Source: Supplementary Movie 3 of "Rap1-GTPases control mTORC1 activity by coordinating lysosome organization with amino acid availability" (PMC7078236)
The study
The authors use cultured human cells to test whether the small GTPases Rap1A and Rap1B have a role in mTORC1 signalling and in the lysosomes on which mTORC1 is activated, in cells with and without amino acids.

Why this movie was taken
It is one of a set of live recordings following lysosomes during amino-acid starvation; companion movies show cells given control siRNA. Here, U2OS cells stably expressing LAMP1-mCherry, a lysosome marker, were transfected with siRNA against both Rap1A and Rap1B and placed in medium without any amino acids. There is one panel and one channel, shown in greyscale: bright signal is LAMP1-mCherry. There is no separate marker for the nucleus or cell edge. Time-lapse fluorescence microscopy, 60x oil objective, about one image per minute; the printed clock gives minutes of starvation, from 15 to 239 min. Playback is 8 frames per second. The white block at lower right of the first frame is stated to be a 10 µm scale bar.

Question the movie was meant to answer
In cells depleted of Rap1A and Rap1B, what do the position, size and number of lysosomes do over about four hours without amino acids?

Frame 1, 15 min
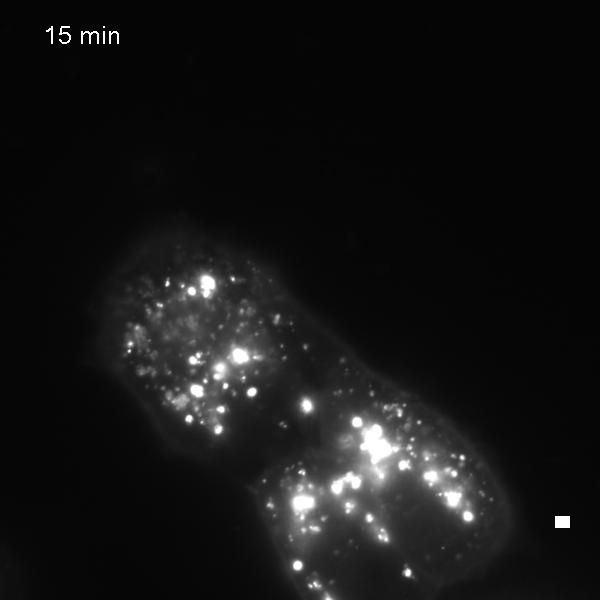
Lysosomes digest proteins and other cargo, and they are also the platform where amino acids switch on mTORC1: Rag GTPases recruit the kinase to the lysosomal membrane, and Rheb activates it there. Kinesin carries lysosomes outward along microtubules and dynein carries them inward. In many cultured cells, amino-acid loss shifts this balance inward, gathering lysosomes near the nucleus as mTORC1 activity falls and autophagy rises. LAMP1-mCherry marks the membranes of lysosomes and late endosomes, but does not report mTORC1 activity. With Rap1A and Rap1B targeted by siRNA, the experiment asks whether starved cells still reorganise this compartment.

At 15 min the neighbouring U2OS cells, probably two or three, hold a very mixed lysosome population. Many small, dim lysosomes lie scattered through the cytoplasm, some close to the faint cell margins, alongside large, intensely bright bodies. The largest patches are probably several lysosomes packed together, though saturation hides whether they are single swollen organelles. In the lower cells, bright lysosomes gather between and alongside dark, lysosome-poor areas that are probably nuclei; in the upper cell they are more dispersed. Gathering is therefore partial, but this frame cannot separate an early starvation response from the effect of Rap1 depletion or the arrangement before starvation.

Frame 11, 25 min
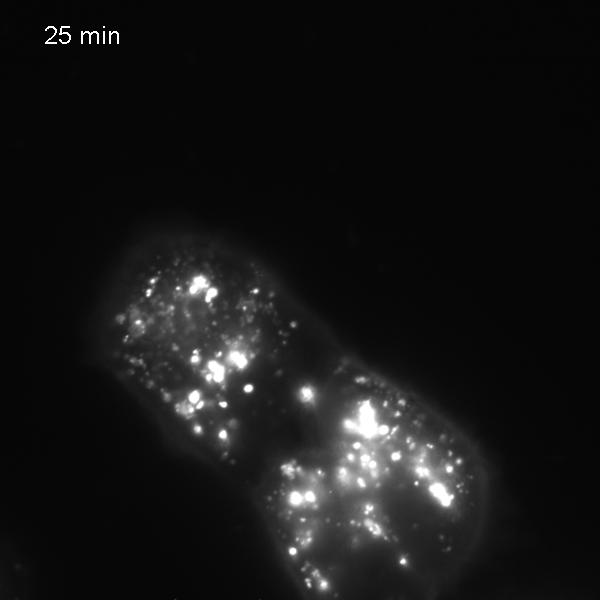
Over these ten minutes the lysosomes regroup locally, with no clear net movement toward a single perinuclear site. In the lower right cell the main cluster stays compact until about 20 min, then stretches out and becomes branched, and by 25 min several distinct lysosomes lie just beneath it. The large patch in the neighbouring lower cell gives way to two round bodies. This supports the earlier reading that the biggest patches are packed lysosomes, although some separation could come from organelles changing focal depth. Elsewhere lysosomes draw together, as along the outer side of the lower right cell, where separate bodies now form one elongated group.

Short microtubule runs, pulled by dynein and kinesin, and reversible contacts would probably explain both behaviours; fusion or fission cannot be resolved. Small lysosomes persist near the margins even as the lower right cell's outer edge retracts slightly, so transport clearly continues, but a starvation-driven redistribution is not yet evident.

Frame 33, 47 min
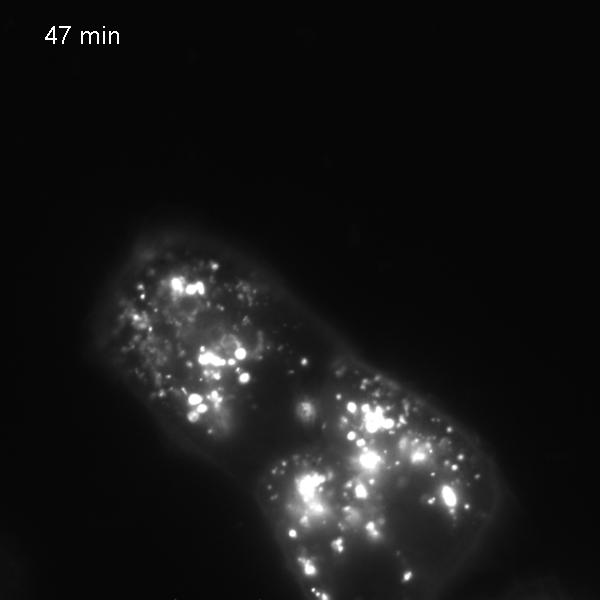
The lysosomes are now consolidating into several local clusters rather than converging on one perinuclear site. In the lower left cell, the two round bodies give way by 29 min to a single bright patch, and by 47 min many lysosomes have packed around it. In the lower right cell, the branched main cluster becomes more compact by 40 min, with round lysosomes still around it, while scattered lysosomes just beneath it condense into a second cluster from about 36 min. The upper cell draws in the lysosomes at its lower end but keeps separate groups.

Dynein-driven transport and lysosome tethering probably contribute, as expected when starvation favours inward movement, yet small lysosomes remain near the cell margins. A faint ring in the upper cell at 47 min may be a swollen endolysosome with LAMP1 on its limiting membrane, though one frame cannot establish enlargement. Without the control cells alongside, none of this can be assigned to Rap1 loss.

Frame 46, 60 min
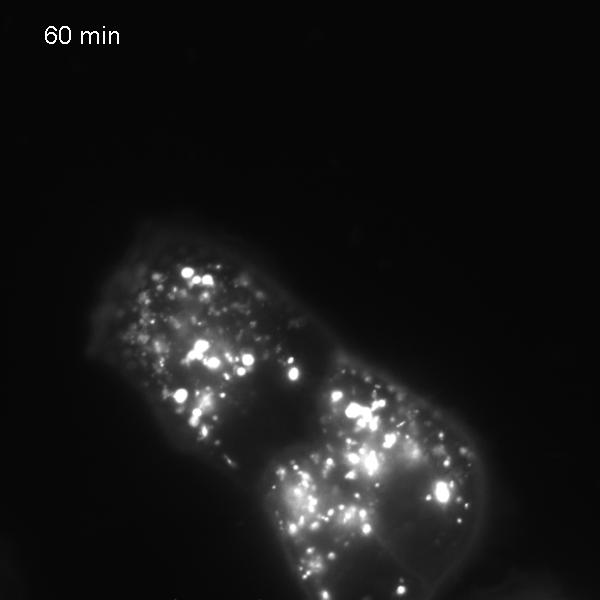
The lysosome clusters prove to be temporary. In the lower left cell, the patch that had packed together by 47 min starts to loosen at about 51-53 min, and by 60 min many separate small lysosomes surround a hazy core, probably lysosomes lying above or below focus. The consolidation I described earlier therefore did not last in this cell. The lower right cell keeps its main cluster but rearranges its members, and its large outer body stays put.

Lysosomes also travel in both senses. From the upper cell's lower group, a few small ones string out along the margin toward the neighbouring cell by 60 min, as kinesin-driven transport could produce. Meanwhile a hazy body beside the upper cell's dark, probably nuclear area brightens, sharpens by 53-56 min and drifts toward that cell's main lysosome population; compaction or refocusing could explain the sharpening. The faint ring seen at 47 min does not persist, which weakens the swelling interpretation. After an hour without amino acids, lysosomes remain mobile and widely distributed, with no sustained perinuclear collapse.

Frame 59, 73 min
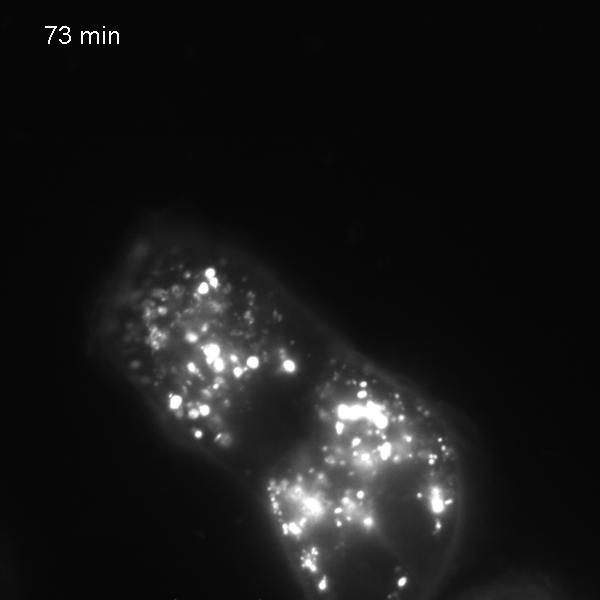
The lysosomes keep exchanging between clusters, and their numbers and spread hardly change. In the lower right cell, the lower cluster is large at 62-64 min, then breaks into separate bodies, while the main cluster packs into a clump at 67 min and stretches into a row by 73 min. The lower left cell forms a bright focus in its hazy core from about 67 min, yet small lysosomes still line its margin. The upper cell's lower group crowds together at 64-67 min, then separates into distinct round bodies. Opposing motors and reversible tethering would probably produce this cycling.

The lower right cell's outer edge draws inward, bringing its peripheral lysosomes closer to the dark area, so not all inward displacement need be motor transport. The upper cell's bright juxtanuclear body stays beside its probable nucleus, so it does not share in the cycling. The small lysosomes strung along that cell's margin at 60 min have mostly gone, probably withdrawn or out of focus.

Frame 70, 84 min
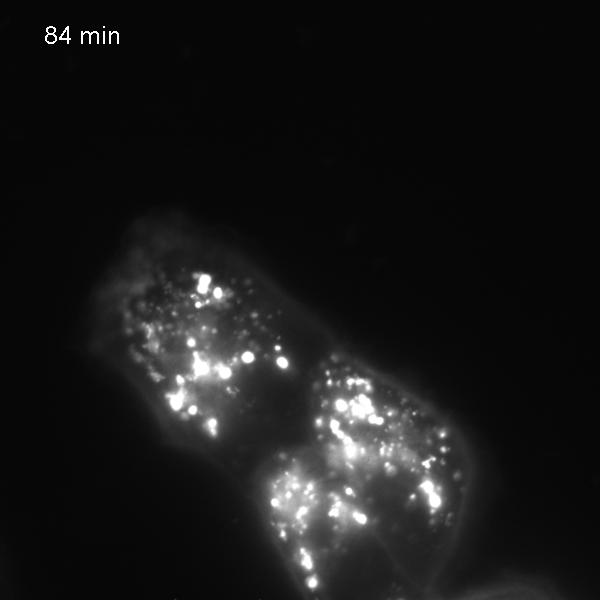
The lower right cell now breaks up its most persistent lysosome cluster. The cluster bends into an arch at 75-77 min and packs tightly at 79 min. Within about a minute it then opens into distinct round bodies, and by 84 min these are loosely spaced, with a short chain below. Such quick separation argues that its members were tethered rather than fused, although fission or refocusing could contribute. Bright lysosomes also appear closer to the margin facing the upper cell, so outward transport probably contributes, and the cell's outer edge spreads slightly, partly reversing the earlier retraction.

The upper cell does the opposite on a small scale: several round lysosomes gather at its lower end by 79-80 min and form one compact group by 84 min. Its bright juxtanuclear body barely moves, with a small companion staying close by, perhaps docked. The lower left cell's bright focus loosens again. Nearly 70 min after recording began, clustering remains local and reversible.

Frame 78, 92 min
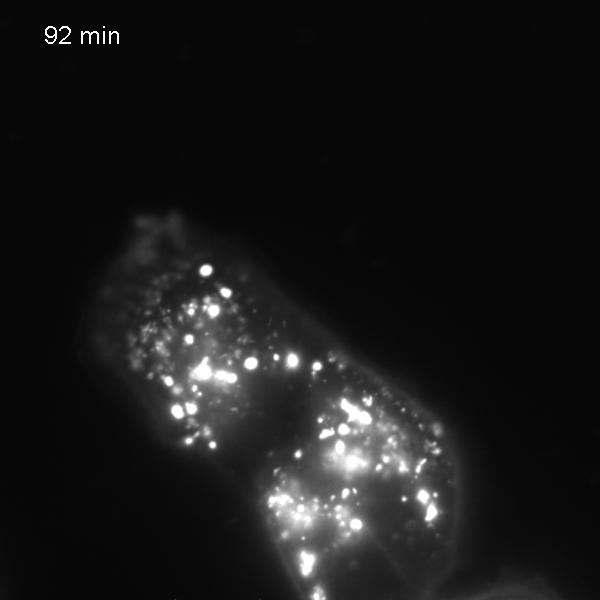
The upper cell now disperses lysosomes while the lower cells pack theirs together again. At its far end, the upper cell's paired bright bodies separate over about three minutes, leaving one round lysosome alone from 88 min. At its lower end, a small lysosome breaks away by 87 min and stays near the margin, as brief kinesin-driven transport followed by tethering would produce. This extends the evidence for reversible contact, though fission remains possible.

The lower right cell repacks its loosely spaced lysosomes by 87-89 min and clears many from the side facing the upper cell. Its outer edge also retracts again, so shape change may contribute. From about 88 min another round lysosome lies beyond the juxtanuclear body, in line with it. Dim LAMP1 signal outlines the lower right cell, and this lysosome sits on that outline, so it probably belongs there, pushed to the edge while its neighbours cleared. Clusters form and loosen locally, without sustained perinuclear collapse.

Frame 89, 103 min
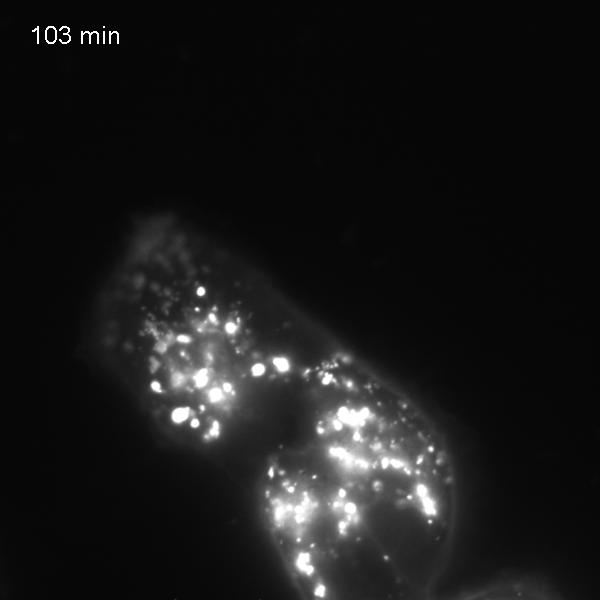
The lower right cell sends lysosomes back toward the margin facing the upper cell, the side it had largely cleared by 92 min. The packed cluster stretches into a chain at 94-96 min, which breaks by 97 min, leaving a separate group of mostly small lysosomes there through 103 min. Kinesin-driven runs along shared microtubules would probably do this. Meanwhile, other lysosomes line up beside that cell's probable nucleus from about 96 min, so outward spread and juxtanuclear gathering occur together.

The row beside the upper probable nucleus splits. Its outermost round body, on the lower right cell's outline, probably joins the chain by 94 min, which supports its belonging to that cell. The other two, inside the upper cell, roughly halve their separation but stay distinct, so no lysosome need have crossed between the cells. At the upper cell's far end, the isolated lysosome moves inward, mostly at 94-96 min, as dynein could produce. Sustained perinuclear collapse is still absent.

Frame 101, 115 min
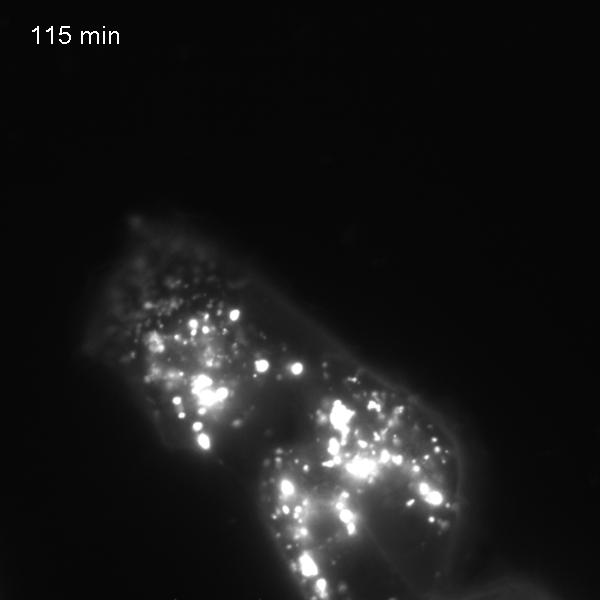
The cells continue to trade clustering for dispersal, and this time the lower right cell's side facing the upper cell loses lysosomes again. The group of mostly small lysosomes near that margin at 103 min thins out from 105-107 min, leaving a few by 115 min. Deeper in the same area, the row beside the lower probable nucleus condenses into one dense cluster by 111-113 min. Dynein runs plus tethering would explain this, though some small lysosomes may have left focus.

In the lower left cell, the hazy core resolves into discrete bodies from about 109 min, supporting the view that it was packed, partly out-of-focus lysosomes. In the upper cell, two central patches join by 107 min and stay together, while the large patch at its lower end loosens into a short chain. Its far-end lysosome moves further inward and probably joins a central group at 113-114 min, just as a neighbouring bright lysosome moves outward and becomes the farthest one. The two thus travel in opposite directions side by side, and the juxtanuclear pair separates. After 115 minutes of starvation, inward movements occur without one lasting perinuclear collection.

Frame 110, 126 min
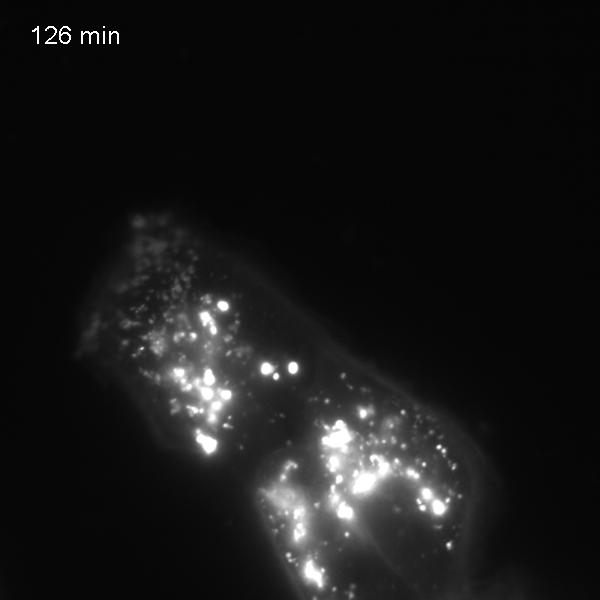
The lysosomes keep swapping between packed and loose states, and after two hours without amino acids they still form no single perinuclear collection. In the lower right cell, the patch above the nuclear cluster breaks into distinct round bodies by 119-121 min and regroups by 126 min, while the cluster beside the probable nucleus persists, perhaps held by sustained dynein pull or tethering. Its outer edge spreads, and small lysosomes remain near it.

The upper cell's central patches, joined earlier, separate into round bodies, whereas the chain at its lower end condenses. The bright lysosome now farthest out shifts to and fro and ends slightly farther out. The juxtanuclear pair draws together at 117-119 min without merging. A small lysosome appears beside one partner, becomes hard to resolve, then lies between them by 123 min, compatible with transient docking; cargo exchange cannot be seen. The lower left cell's bodies blur into haze again, probably through movement out of focus rather than lysosome loss.

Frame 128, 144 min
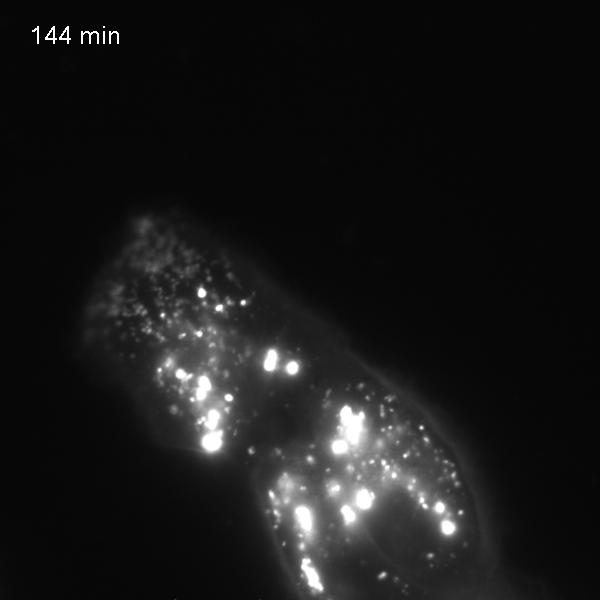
The upper cell probably sends its far-end lysosome to the juxtanuclear pair. That lysosome hardly moves until 137 min, shifts slightly at 138 min, and within the next minute is gone, just as a third round body appears beside the pair at 139 min. The newcomer closes in over the following minutes, and by 144 min it and one partner form an elongated body. A sudden dynein-driven run followed by docking would explain this; fusion is unresolved, and identity is inferred from the timing. The small companion is no longer distinct, perhaps docked or out of focus.

The lower right cell loosens the cluster beside its probable nucleus, mostly by 135 min, leaving a few round bodies and small lysosomes, so the hold I proposed earlier was temporary. Its upper cluster puts out a short chain at 138 min, then repacks. The lower left cell gathers lysosomes into a bright patch from about 132 min.

Small lysosomes still line the lower right cell's margin, so gathering remains local after 144 minutes of starvation.

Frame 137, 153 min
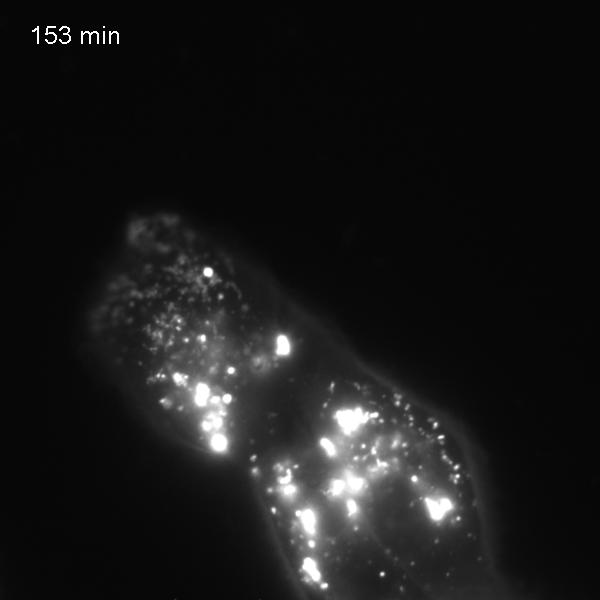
The juxtanuclear lysosomes regroup without fusing into one lasting body. The three draw together by 147 min, then one blurs into haze while the other two line up as a tight pair. This argues that the elongated body seen at 144 min was docked lysosomes; the fading member probably left focus, though LAMP1 alone cannot exclude its breakdown.

The lower right cell reshapes its upper cluster, extending an arm toward the outer side at 147 min and leaving a separate body behind by 149 min. On the outer side of the probable nucleus, two round lysosomes meet by 147 min and form a lobed group. Small lysosomes now line its outer margin more distinctly, through outward transport or refocusing.

In the upper cell, a bright lysosome drifts inward until 151 min; a similar one lies much farther out at 153 min, suggesting a fast kinesin-driven reversal if it is the same. Transport remains bidirectional, without sustained perinuclear collapse.

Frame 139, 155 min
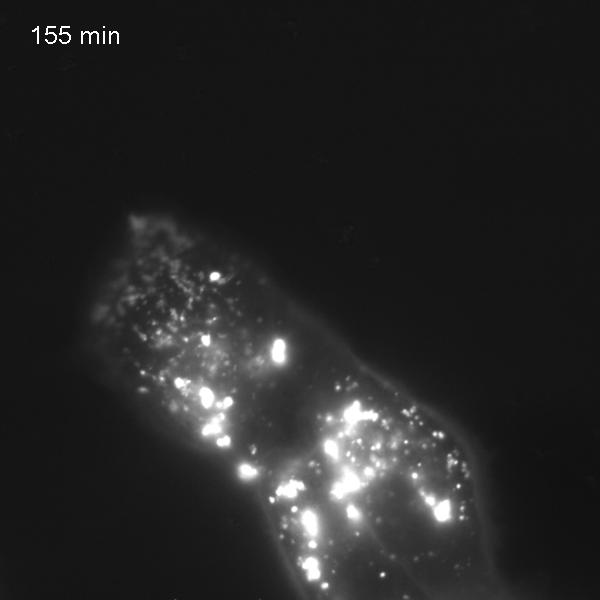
One large lysosome now breaks out of the upper cell's lower cluster and travels toward the lower left cell. Between 153 and 154 min the bright round body at that cluster's tip leaves its place, and a similar one appears farther along the margin below the upper probable nucleus, where it stays at 155 min. A fast run with a sudden stop fits motor transport along a microtubule followed by tethering, though identity is inferred from the timing, and microtubule polarity here is unknown. It stops just short of the lower left cell's faint outline, so it has probably reached the end of the upper cell's own cytoplasm rather than crossed into its neighbour.

In the lower right cell, two bright groups close beside the probable nucleus pack together by 154 min, while the lobed group on its outer side loosens into a short chain. The whole field brightens at 155 min, so the clearer small lysosomes need not mean greater numbers. Dispersal and packing still coexist.

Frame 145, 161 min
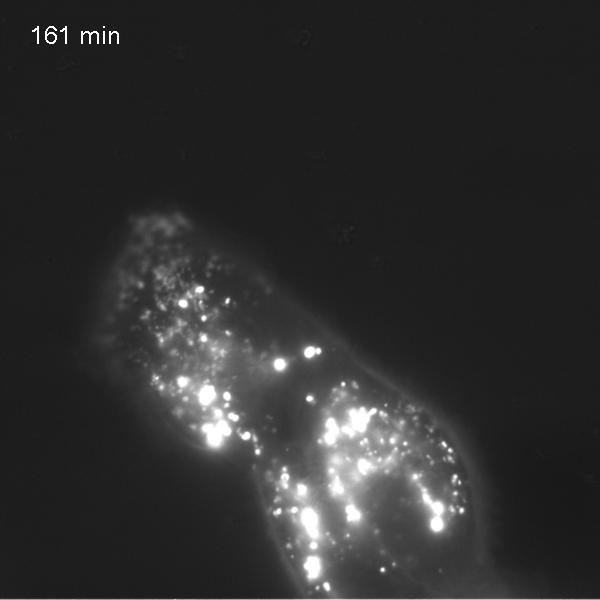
The cells undo several of their recent lysosome groupings. The large lysosome that ran out from the upper cell's lower cluster is gone from its stopping point by 156 min, just as a similar bright body reappears at the cluster's tip. It probably ran back within a minute, so its tethering was brief. That cluster then packs together by 159 min, while small lysosomes still string out along the margin.

The juxtanuclear pair stays tight, rounds up and turns, then abruptly parts between 160 and 161 min. Two round bodies remain, the farther one with a small companion. This again supports docking rather than complete fusion, with motor pull probably breaking the contact, though fission is possible. Small lysosomes appear along the same nuclear edge from 157 min and may have supplied the companion.

The lower left cell's bright patch scatters into small bodies by 161 min. In the lower right cell, the upper cluster persists while the group beneath it fades into haze, through dispersal or loss of focus. Sustained perinuclear collapse remains absent.

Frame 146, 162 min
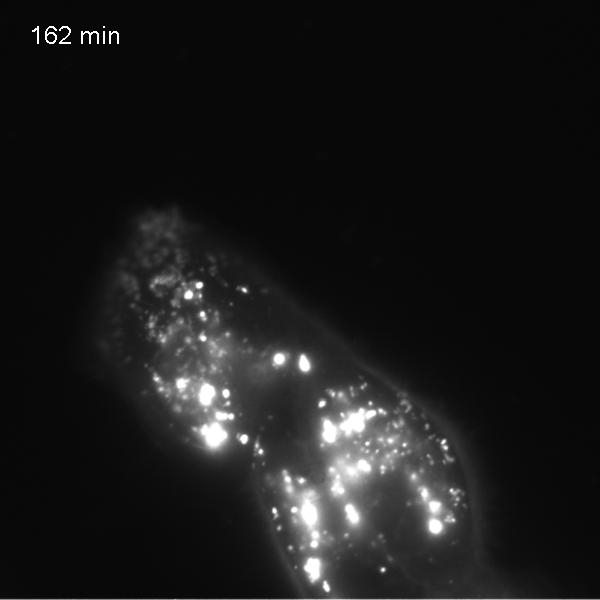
The juxtanuclear lysosomes begin to close up again within a minute of parting. The farther body comes back toward its partner, narrowing the gap by roughly a fifth, while its small companion, beside it at 161 min, is probably now the pointed end of a teardrop-shaped body. Docking or early fusion would both look like this at this resolution, so the recent separation was not a one-way dispersal.

Small lysosomes move independently of this pair. The one on the nuclear edge is gone from its place, and a similar one now lies nearer the lower right cell's upper cluster. In the upper cell, a small lysosome probably runs toward the margin while two brighter ones draw together. These short, differently directed moves suggest that each organelle has its own balance of motor pull and tethering.

The largest clusters hold their places. The whole field darkens, so weaker haze is not evidence of lysosome loss.

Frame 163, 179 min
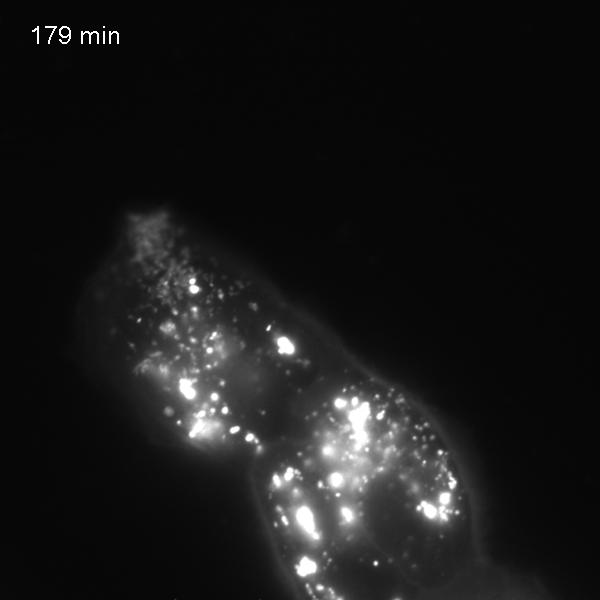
The upper cell clears many small lysosomes from its outer flank. The dim lysosomes there at 162 min thin out, and by 173-179 min a faint, lysosome-poor margin surrounds a narrower central population. Dynein-driven withdrawal could do this, but the margin also seems to spread, and refocusing may contribute, so this is not yet clear perinuclear collapse. Its lower cluster meanwhile feeds a short chain along the margin beneath the probable nucleus, clearest from 165 to 173 min, before its core turns hazy by 179 min.

The juxtanuclear pair rejoins by 165 min and stays together, turning and showing lobes at 173 min, so prolonged docking fits better than complete fusion. The lower right cell rearranges its upper cluster into a column by 165 min and keeps it, perhaps by tethering along microtubules. Beyond its probable nucleus, lysosomes pack and repack, while small ones still line the outer margin. Nearly three hours into starvation, gathering remains local.

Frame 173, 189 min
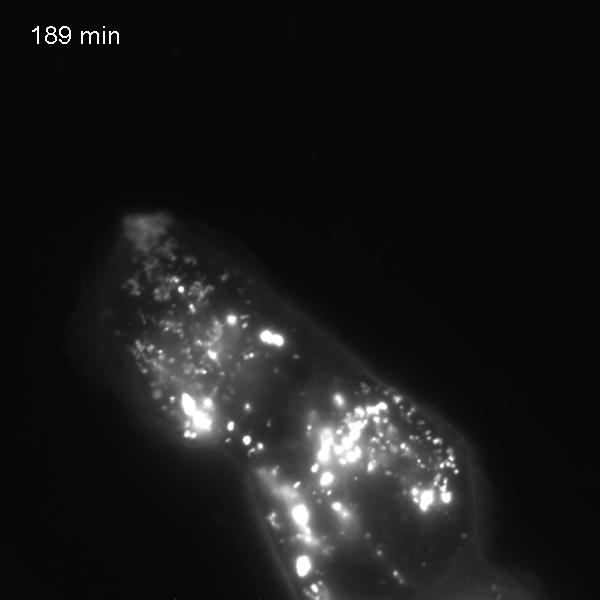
The lower right cell dismantles the column of lysosomes it had held since about 165 min. The column stays packed until 182 min, opens at 184 min, and by 186-189 min has become many distinct round bodies, while much of the haze around it resolves. The tethering I proposed was therefore temporary; motor pull probably separates the members, with refocusing contributing. Small lysosomes still line the outer margin, so the cell loosens this cluster without emptying its periphery.

The upper cell goes the other way: the two bright groups at its lower end close up by 186 min and stay together. A bright lysosome, probably from farther out, appears nearer the juxtanuclear pair at 186 min, consistent with a short dynein-driven run. That pair stretches into two clear lobes by 189 min, again favouring docking over complete fusion. The lower left cell's upper group forms an arch at 182 min, then blurs. Packing and dispersal remain local after three hours of starvation.

